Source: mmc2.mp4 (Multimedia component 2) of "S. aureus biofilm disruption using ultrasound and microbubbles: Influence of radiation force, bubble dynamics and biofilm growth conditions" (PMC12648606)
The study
The authors combine lipid-shelled, perfluorobutane-filled microbubbles with 1.1 MHz focused ultrasound on Staphylococcus aureus (SH1000) biofilms in microfluidic channels, and test how pressure and beam direction matter.

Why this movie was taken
To watch microbubbles on the chip during ultrasound at the lower of two peak negative pressures, 360 kPa. It is high-speed transmitted-light brightfield, with no fluorescent marker. The transducer is above the chip, so the beam points down; the microbubbles (4 × 10^8/mL, mean about 1 µm) normally float up before exposure. Ultrasound comes as pulses at 1 kHz, 1 % duty cycle, for 5 s. Dark round objects are larger microbubbles (over 10 µm); small ones appear only as fine background speckle or grey. Single panel, about 2.17 mm wide, larger than the focal region (about 1.3 mm across). Red clock in seconds, from -0.34 to 4.98; zero is presumably ultrasound onset. Scale bar 500 µm. Whether a biofilm is present in this field is not stated.

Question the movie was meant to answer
How, if at all, do microbubbles of different sizes respond to ultrasound at this pressure, and where in the field?

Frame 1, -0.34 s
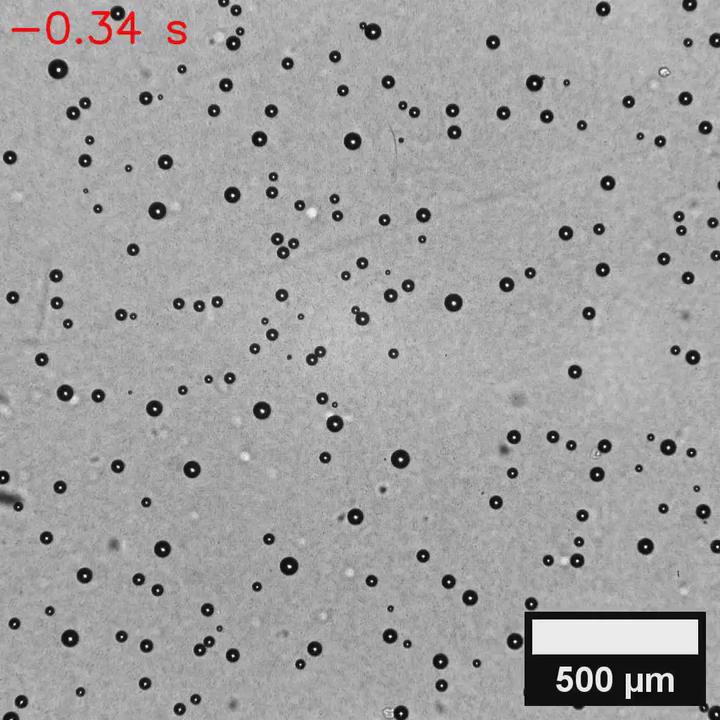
The system is a suspension of gas microbubbles, each a perfluorobutane core held in a lipid shell that slows dissolution and coalescence. Because gas compresses so easily, a bubble shrinks and swells with each pressure cycle, turning ultrasound into local flow and stress, which is how it could disrupt a *S. aureus* biofilm. Single cocci, about 1 µm across, cannot be made out here, so the frame does not show whether a biofilm is present.

Size should govern the response. A free bubble resonates at 1.1 MHz when roughly 6 µm across, though shells and walls shift this. The dark bubbles, roughly 15 to 60 µm, lie well above that size and the 1 µm population below it. The beam also pushes bubbles downward against buoyancy, and pulsating neighbours can attract each other. The experiment asks which of these effects appear at 360 kPa, and whether they are confined to the focal region.

The bubbles now appear to be in their pre-exposure state. The large ones are scattered, mostly separate and similarly sharp, so they probably share one plane, presumably under the channel roof after floating up. The small bubbles probably contribute to the fine, fairly even speckle between them, with no obvious clusters or cleared zone. One frame cannot show whether anything is drifting.

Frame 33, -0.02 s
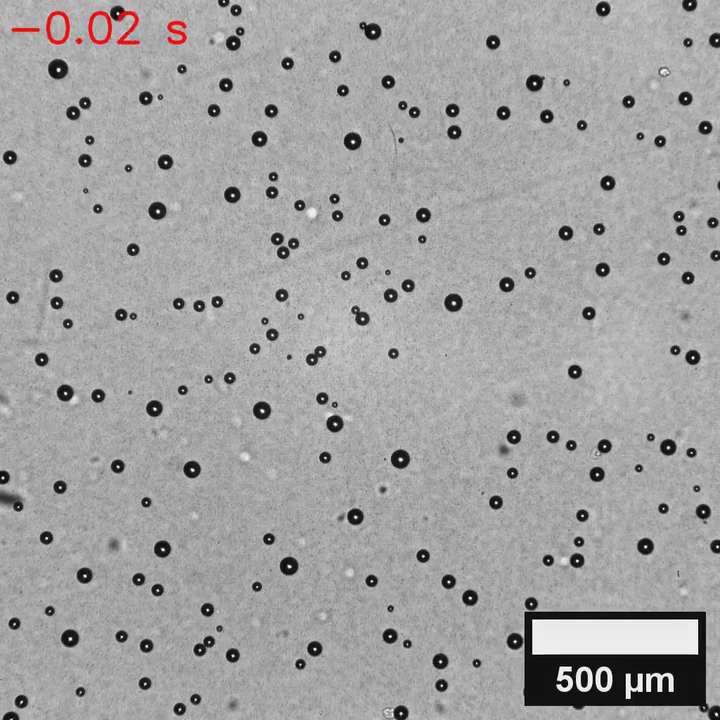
The microbubbles are at rest just before ultrasound onset, and this stillness is the baseline for judging what the sound does. Every large bubble I can follow keeps its position, size and sharpness over 0.32 s, so there is no measurable flow at their level, and neighbours that nearly touch neither merge nor draw together.

The lack of rising also supports the earlier guess that they are lodged under the channel roof. By Stokes' law, a free 15 µm gas bubble in water would climb about 40 µm in this time and a 40 µm one nearly 300 µm, which should have changed their focus. Adhesion to the surface could also help hold them.

The fine speckle shows no clustering or clearing, but 1 µm bubbles rise under 1 µm per second, so its constancy says little about where they sit. Fast, organised motion after zero would therefore point to the ultrasound rather than to buoyancy or residual flow.

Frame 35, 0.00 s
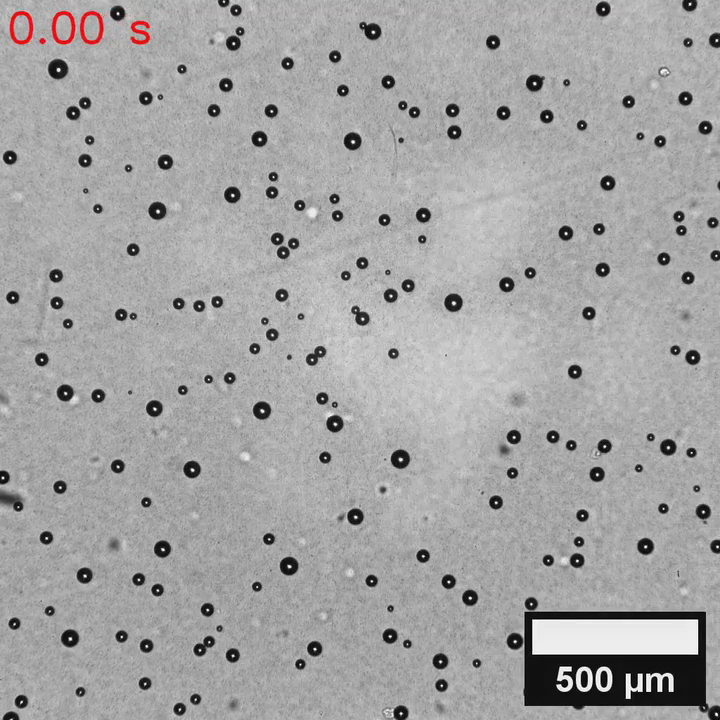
The smallest microbubbles have probably begun responding to the ultrasound, while the large ones have not. Between −0.01 and 0.00 s the fine speckle thins and smooths over an irregular, lobed patch near the middle of the field, roughly 0.6 by 1 mm, and more light passes through. That places onset at about zero, and the main patch would fit inside the 1.3 mm focal region, where pressure is highest. Fainter, separate clearings open at the same moment, the strongest about 0.7 mm away among the crowded large bubbles, so the field acting on the small bubbles is probably uneven from the start, perhaps through reflections or side lobes.

At most about ten pulses fit in this interval, only some 0.1 ms of actual sound. Radiation force is a likely cause, pushing small bubbles down from the roof and out of focus. Shell rupture and gas loss, or gathering into clusters too faint to resolve, would also leave fewer scatterers. One frame cannot separate these.

Large bubbles inside the patch keep their position and size, so the difference depends on bubble size as well as place. Driven well above resonance and probably held against the roof, they should respond weakly, although the camera cannot resolve megahertz pulsation.

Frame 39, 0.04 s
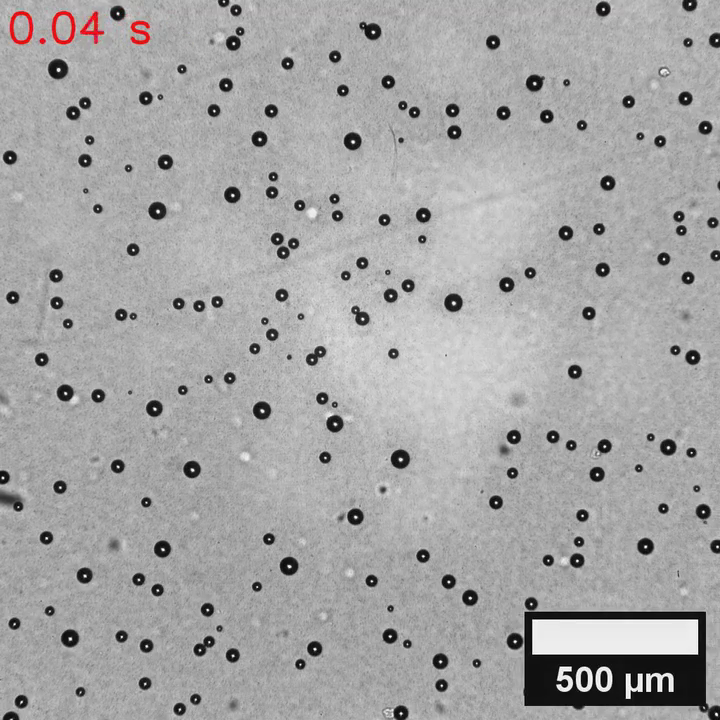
The small microbubbles keep responding, but more slowly than at onset. Between 0.00 and 0.04 s the patch brightens by a further 40 % or so at its core and about 70 % toward its margins, so the clearing spreads a little as it deepens. About 40 more pulses fit here, or some 0.4 ms of sound, yet at the core they add less than half of what the first ten or fewer pulses did. The most responsive small bubbles, and those at the highest pressure, were probably affected first.

The patch does not refill between pulses, but this cannot separate downward displacement from rupture: a pushed 1 µm bubble would rise back by well under 0.1 µm in 40 ms. Clustering has less support so far, because no new aggregates can be resolved.

The large bubbles within the patch still neither move, shrink nor merge. A small dark body about 10 µm across at the patch margin, probably a bubble and motionless before onset, has however started to move, some 5 µm toward the middle of the patch. Sound can therefore shift bodies at the small end of the resolved range, while the larger ones probably stay lodged under the roof.

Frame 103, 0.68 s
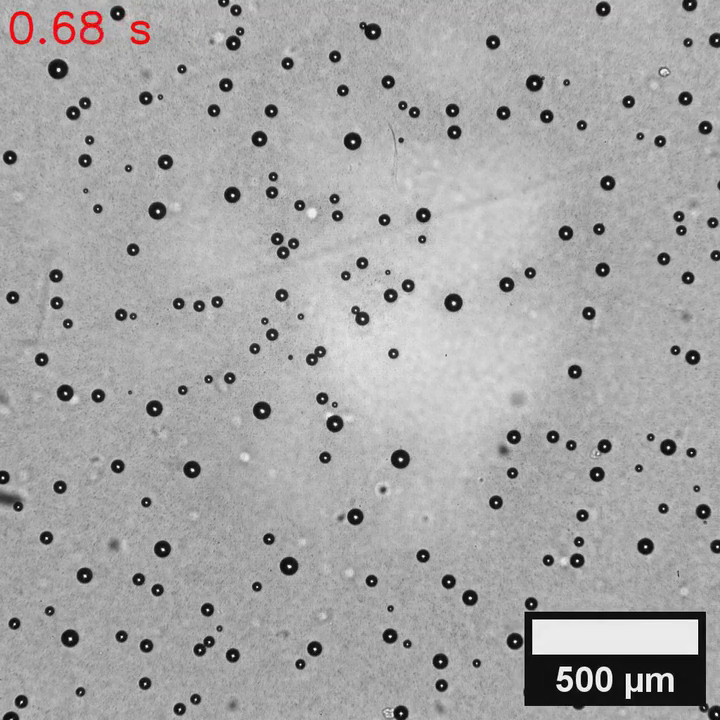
The small microbubbles keep responding, now slowly, and the patch gains internal structure. From 0.04 to 0.68 s the brightening concentrates along an elongated core near the crowded large bubbles, while the outer edge on the opposite side creeps out only slightly. Just beyond that edge a faint arc turns greyer than it was before the sound, so small bubbles are probably collecting there while others leave the core. About 640 pulses (6.4 ms of sound) fit here, so far more sound yields less change at the centre than the first few pulses did. Rupture alone should only lighten the field, so the grey arc favours some displacement of intact bubbles.

Inside the patch, faint blurred mottling replaces the fine speckle. It could come from small bubbles pushed below the focal plane, but it is too faint to decide.

The small body of about 10 µm at the patch margin drifts some 35 µm further toward the middle of the patch, quickly at first and then more slowly, which points to local streaming or radiation force. Another bubble, about 14 µm across, shifts about 4 µm. The larger bubbles keep their size and spacing.

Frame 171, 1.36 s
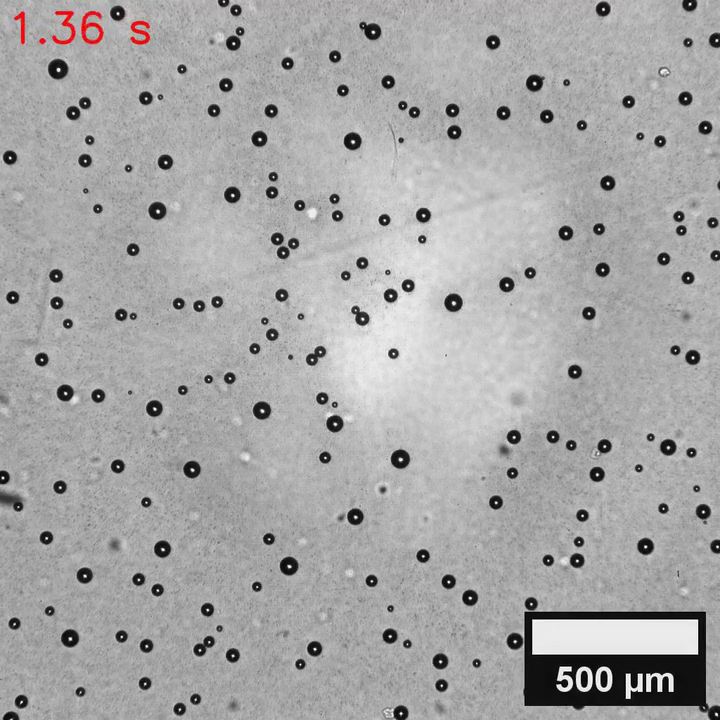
The small microbubbles go on responding, but unevenly. The side of the patch nearest the crowded large bubbles brightens gradually, strengthening a core a few hundred micrometres across, while most of the opposite side changes little and keeps its faint mottling. The outer boundary barely advances, although about 680 more pulses (6.8 ms of sound) fit here. Beyond it the greyer arc darkens and lengthens into a partial rim. Losing scatterers from the core while gaining them in the rim fits intact bubbles carried sideways by streaming or uneven radiation force, although continued rupture or gas loss could also lighten the core.

Far from the patch, a few discrete dark specks begin to stand out from the fine speckle. They are probably small bubbles gathering into pairs or clusters, as mutual attraction between pulsating neighbours would do.

The large bubbles, even those in the core, still neither move nor shrink. The small body that drifted along the patch margin slows, turns and shifts only about 7 µm more, so whatever flow or force carried it has weakened or changed direction there. The size-dependent response therefore continues, with no visible merging of large bubbles.

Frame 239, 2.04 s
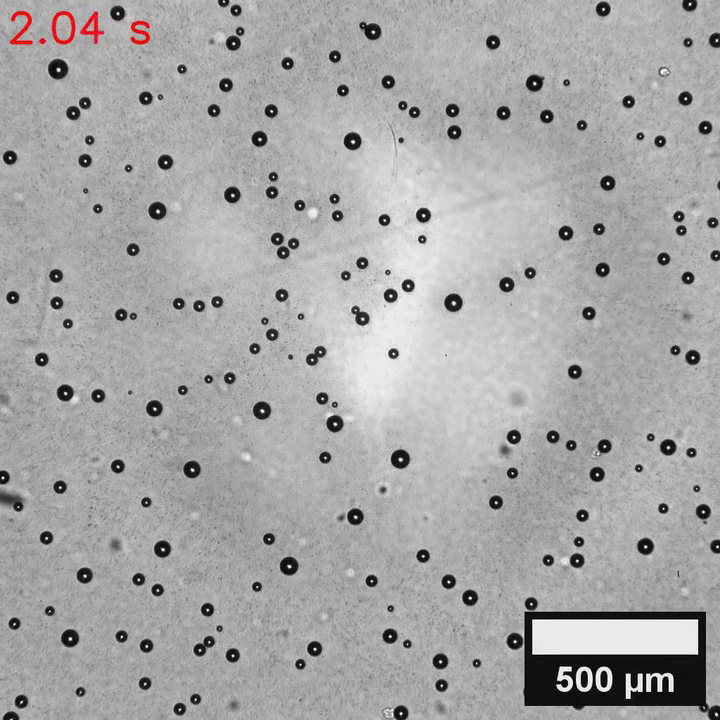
The small microbubbles now seem to be redistributing within and around the cleared patch as well as leaving it. The brightest core lengthens into a band roughly 0.8 mm long and 0.2 mm wide, running across the patch beside the crowded large bubbles, while part of the opposite side turns slightly greyer. Around the patch the grey rim becomes broad, some 0.75 mm from its centre, and a zone beyond it lightens. The change is gradual, over about 680 more pulses (6.8 ms of sound).

Rupture or gas loss alone should only remove scatterers, so a darkening rim between two lightening zones fits better with intact small bubbles being carried sideways, probably by acoustic streaming or uneven radiation force. This is an inference, since no single 1 µm bubble can be followed, and some rupture could still occur. Discrete dark specks become about twice as frequent outside the rim, so clustering probably continues there.

The small body at the patch margin drifts back a few micrometres and blurs, as if it were leaving the focal plane. The large bubbles, including those in the band, keep their position and size, so any flow is too weak to dislodge them or runs deeper than their plane.

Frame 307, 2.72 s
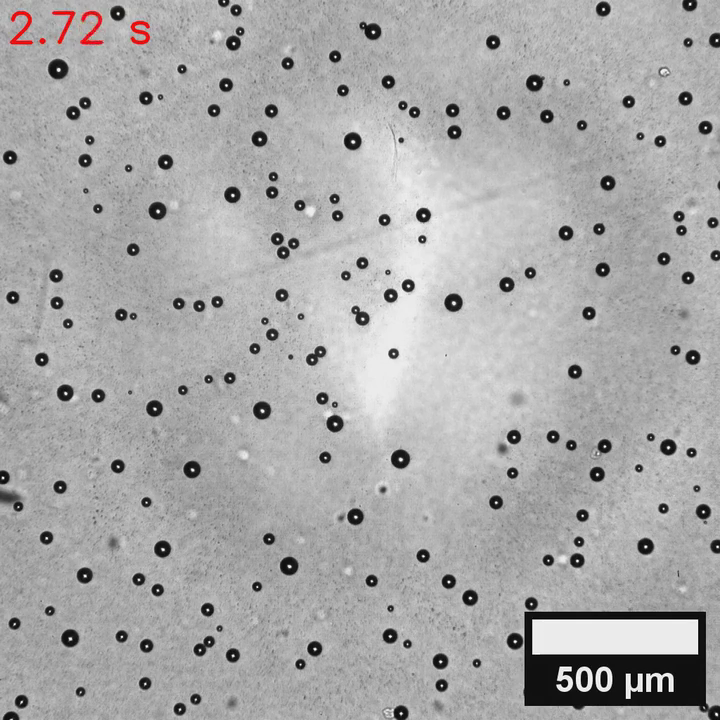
The small microbubbles continue to redistribute rather than simply disappear. Over about 680 more pulses the clear band narrows along most of its length, and one end shifts some 10 to 20 µm away from the crowded large bubbles, while the rest of the patch stays greyer and faintly mottled. The greyer rim persists around the patch. Lateral sorting of intact bubbles explains this better than uniform rupture, which should widen or lighten the clearing. Streaming or an uneven pressure field could draw bubbles into neighbouring lanes, but none can be followed individually.

Discrete dark specks become clearly more numerous, above all outside the rim, so small bubbles are probably gathering into clusters or coalescing there.

Several blurred objects at other depths jerk together by about 8 to 10 µm and then partly return, all within 0.7 s and across the whole field, while the background light shifts slightly. Such a shared, reversing movement suggests a brief disturbance of the liquid, chip or illumination and does not establish a steady flow that could reshape the patch. The in-focus large bubbles neither move, shrink nor merge.

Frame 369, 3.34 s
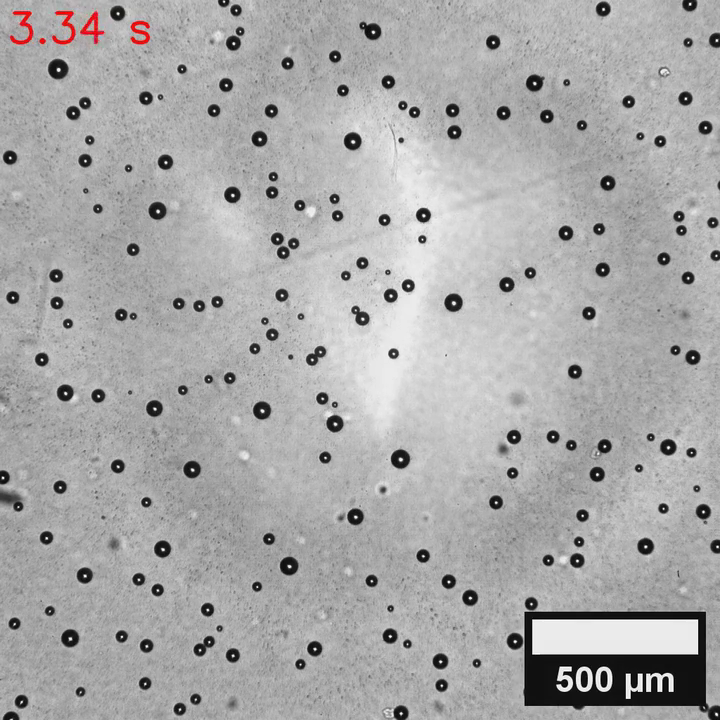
The small microbubbles keep sorting into denser and sparser lanes. The main clear band narrows slightly and one end shifts 10 to 15 µm away from the crowded large bubbles. The fainter clearing among those bubbles, which opened when the sound began, contracts from a diffuse patch into a short streak. Its far flank greys over while its leading edge hardly moves, so its middle shifts about 25 to 30 µm toward the band. The two lie roughly 0.5 to 0.6 mm apart, near but below half a wavelength in water (about 0.7 mm), so a lateral standing wave may contribute, although small bubbles seem to be sweeping in from one side.

The greyer rim still surrounds the patch, its inner edge near the width of the focal region and its darkest part just outside it. Discrete dark specks keep increasing there and beyond it. Small bubbles probably collect and cluster in this zone, which again favours redistribution over wholesale rupture.

The blurred objects at other depths move back by a few micrometres together, so their motion does not match the streak's. The in-focus large bubbles stay put, unchanged in size.

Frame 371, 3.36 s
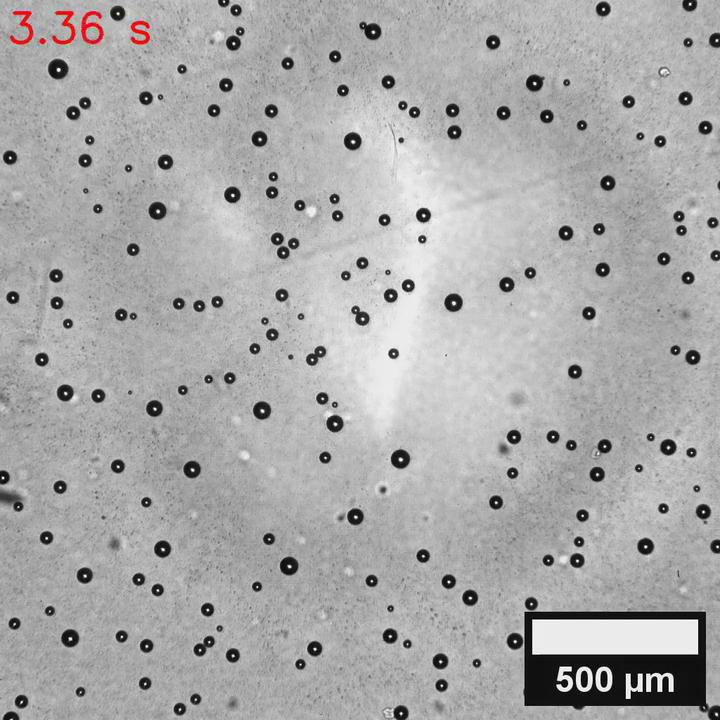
The microbubble suspension does not visibly change over these 0.02 s. The clear band, the short streak among the crowded large bubbles and the greyer rim keep their place and contrast, and the large bubbles stay put at the same size.

About 20 pulses (0.2 ms of sound) fit here, roughly twice as many as accompanied the first clearing at onset. The small bubbles able to respond within a few pulses have therefore probably already been displaced or lost, leaving only slow redistribution. At the several tens of micrometres per 0.6 s estimated for the streak, small bubbles would move only about 1 to 2 µm now, too little to detect. This stillness therefore fits slow sorting, but cannot separate streaming from a standing wave or show that the pattern has reached a steady state. It does argue against any sudden burst or merger among the resolved bubbles in this interval.

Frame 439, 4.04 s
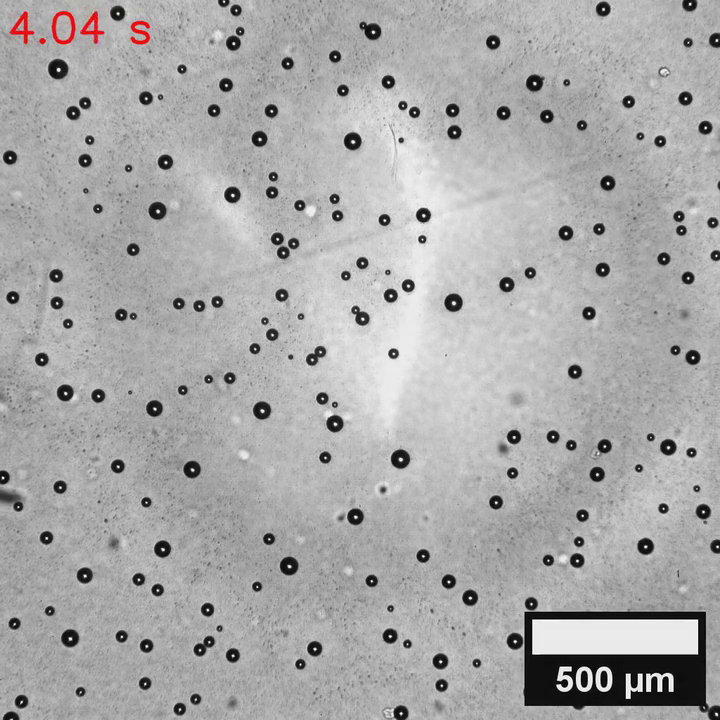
The small microbubbles go on sorting gradually into denser and sparser lanes rather than settling into a fixed pattern. Over about 680 more pulses, one end of the clear band narrows and shifts roughly 10 to 25 µm away from the crowded large bubbles. The short streak among those bubbles narrows, gains contrast along a length of about 0.4 mm, and its middle shifts some 25 to 30 µm the same way as its far flank fills in. Clearings that sharpen and migrate fit intact bubbles being swept together along their borders, probably by streaming and radiation force, better than continued rupture.

The streak lies at an angle to the straight part of the band, which weakens the earlier idea of one simple lateral standing wave; reflections could still create a more complex field. The greyer rim keeps its contrast.

Around the rim, some neighbouring dark specks drift together over 10 to 20 µm and become one darker speck. Small bubbles or clusters are therefore joining, as mutual attraction between pulsating bubbles predicts, though contact and true coalescence look alike here. The large bubbles neither move nor change size, so size selectivity persists.

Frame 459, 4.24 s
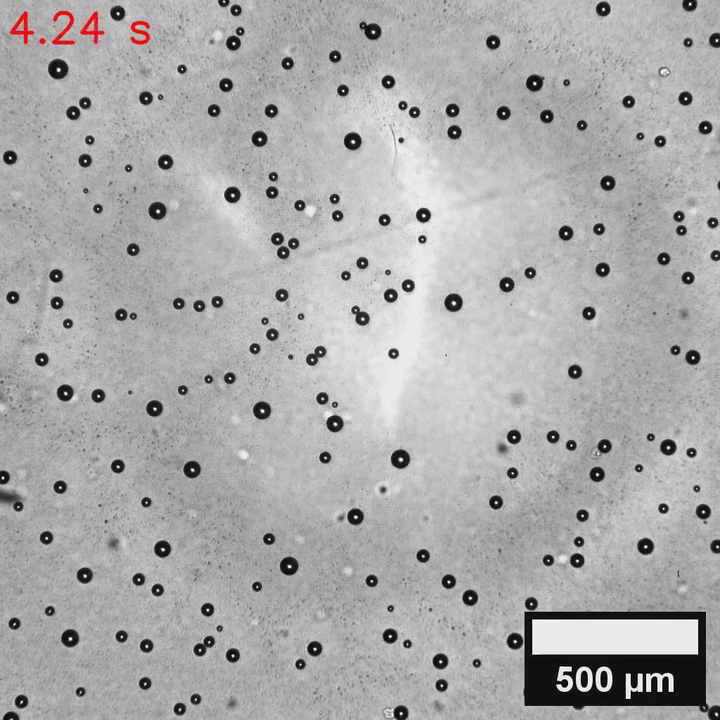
The small microbubbles keep sorting at the same slow pace, with little visible change over 0.2 s. About 200 pulses (2 ms of sound) fit here, and at the earlier drift of roughly 20 to 30 µm per 0.7 s the lanes should move only about 6 to 8 µm. One end of the clear band and the short streak shift by about that, so the process shows no clear sign of speeding up, stopping or reversing.

Many fine, sharp specks lie among the crowded large bubbles, between the streak and the band, and most barely move. Several could not be resolved when the sound began and have darkened since, so they are probably clusters or merged bubbles that formed near the roof during exposure, rather than single bubbles that resisted it throughout. The diffuse lanes then probably reflect bubbles at another depth, as suggested earlier.

The large bubbles still neither move, shrink nor merge.

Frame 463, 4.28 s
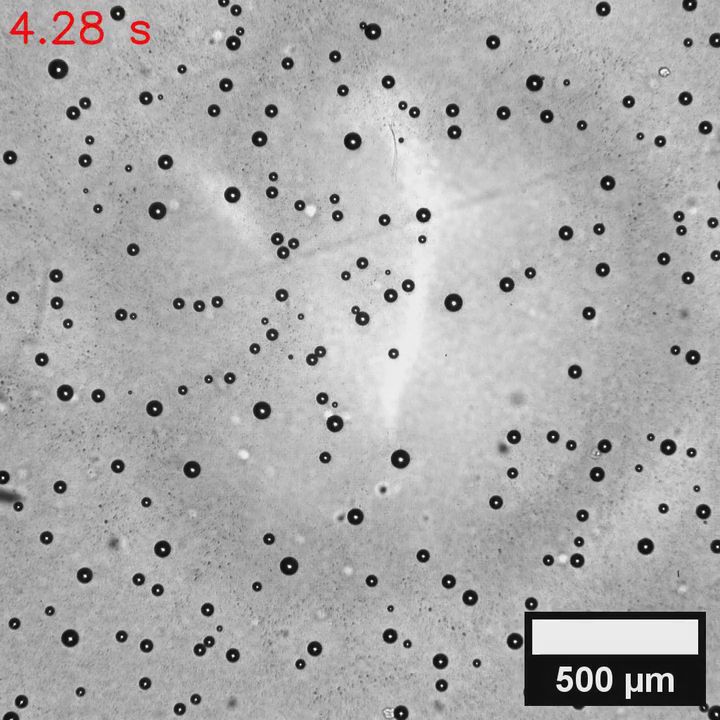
The microbubble suspension shows no measurable change over these 0.04 s. About 40 pulses (0.4 ms of sound) fit here. At the earlier lane drift of roughly 20 to 30 µm per 0.7 s, the clear band and short streak should move only 1 to 2 µm, too little to detect. The stillness therefore fits continued slow sorting and cannot show that it has stopped, but it does argue against any abrupt collapse or merger among the resolved bubbles.

Around the patch, fine sharp specks within the greyer rim also hold their positions. If these are small bubbles or clusters, they probably rest near the large bubbles' plane, while the diffuse grey comes from bubbles at another depth. The lighter zone just outside the rim was not there before the sound, so it does not simply reflect uneven starting density. Small bubbles may also be drawn inward from beyond the rim, or be thinned as they gather into specks, although a slow drift in illumination adds to the lightening.

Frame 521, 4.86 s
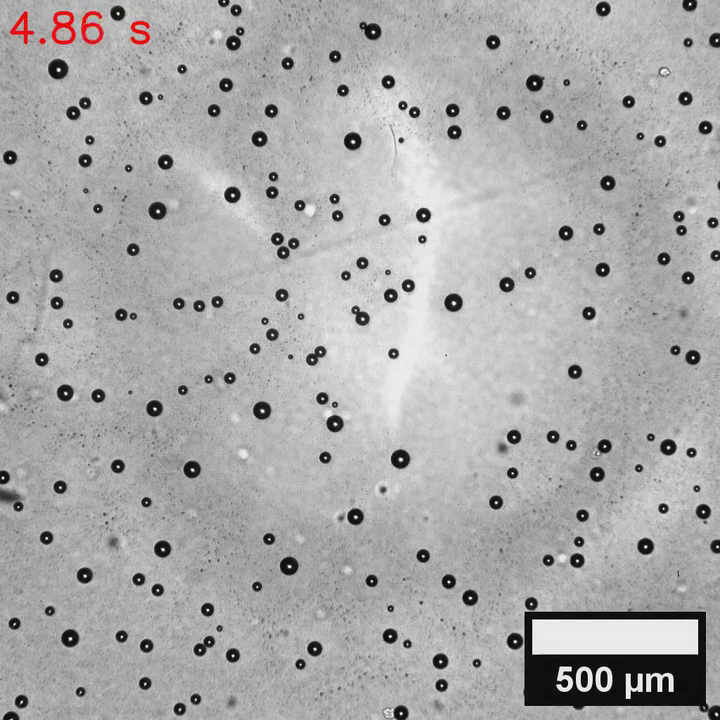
The small microbubbles keep sorting sideways at a similar slow pace almost to the end of the 5 s exposure. Over about 580 more pulses (5.8 ms of sound), one end of the clear band shifts another 10 to 25 µm or so away from the crowded large bubbles, while the streak among them thins and its middle creeps about 15 to 20 µm the same way. The pattern has therefore not reached a steady state, as expected if intact bubbles below the focal plane are still being carried by streaming or uneven radiation force.

The greyer rim and the lighter zone outside it persist, with the rim's inner edge creeping outward. Near the rim several dark specks approach their neighbours over 10 to 25 µm and join into one, so clustering or coalescence of small bubbles goes on beside the sideways sorting. Together these favour survival of many small bubbles, although rupture of some is not excluded.

Blurred objects drift only 2 to 3 µm, so motion at their depth lags the lanes. The large bubbles stay put, and after nearly 49 ms of cumulative sound they show no collapse or merging.

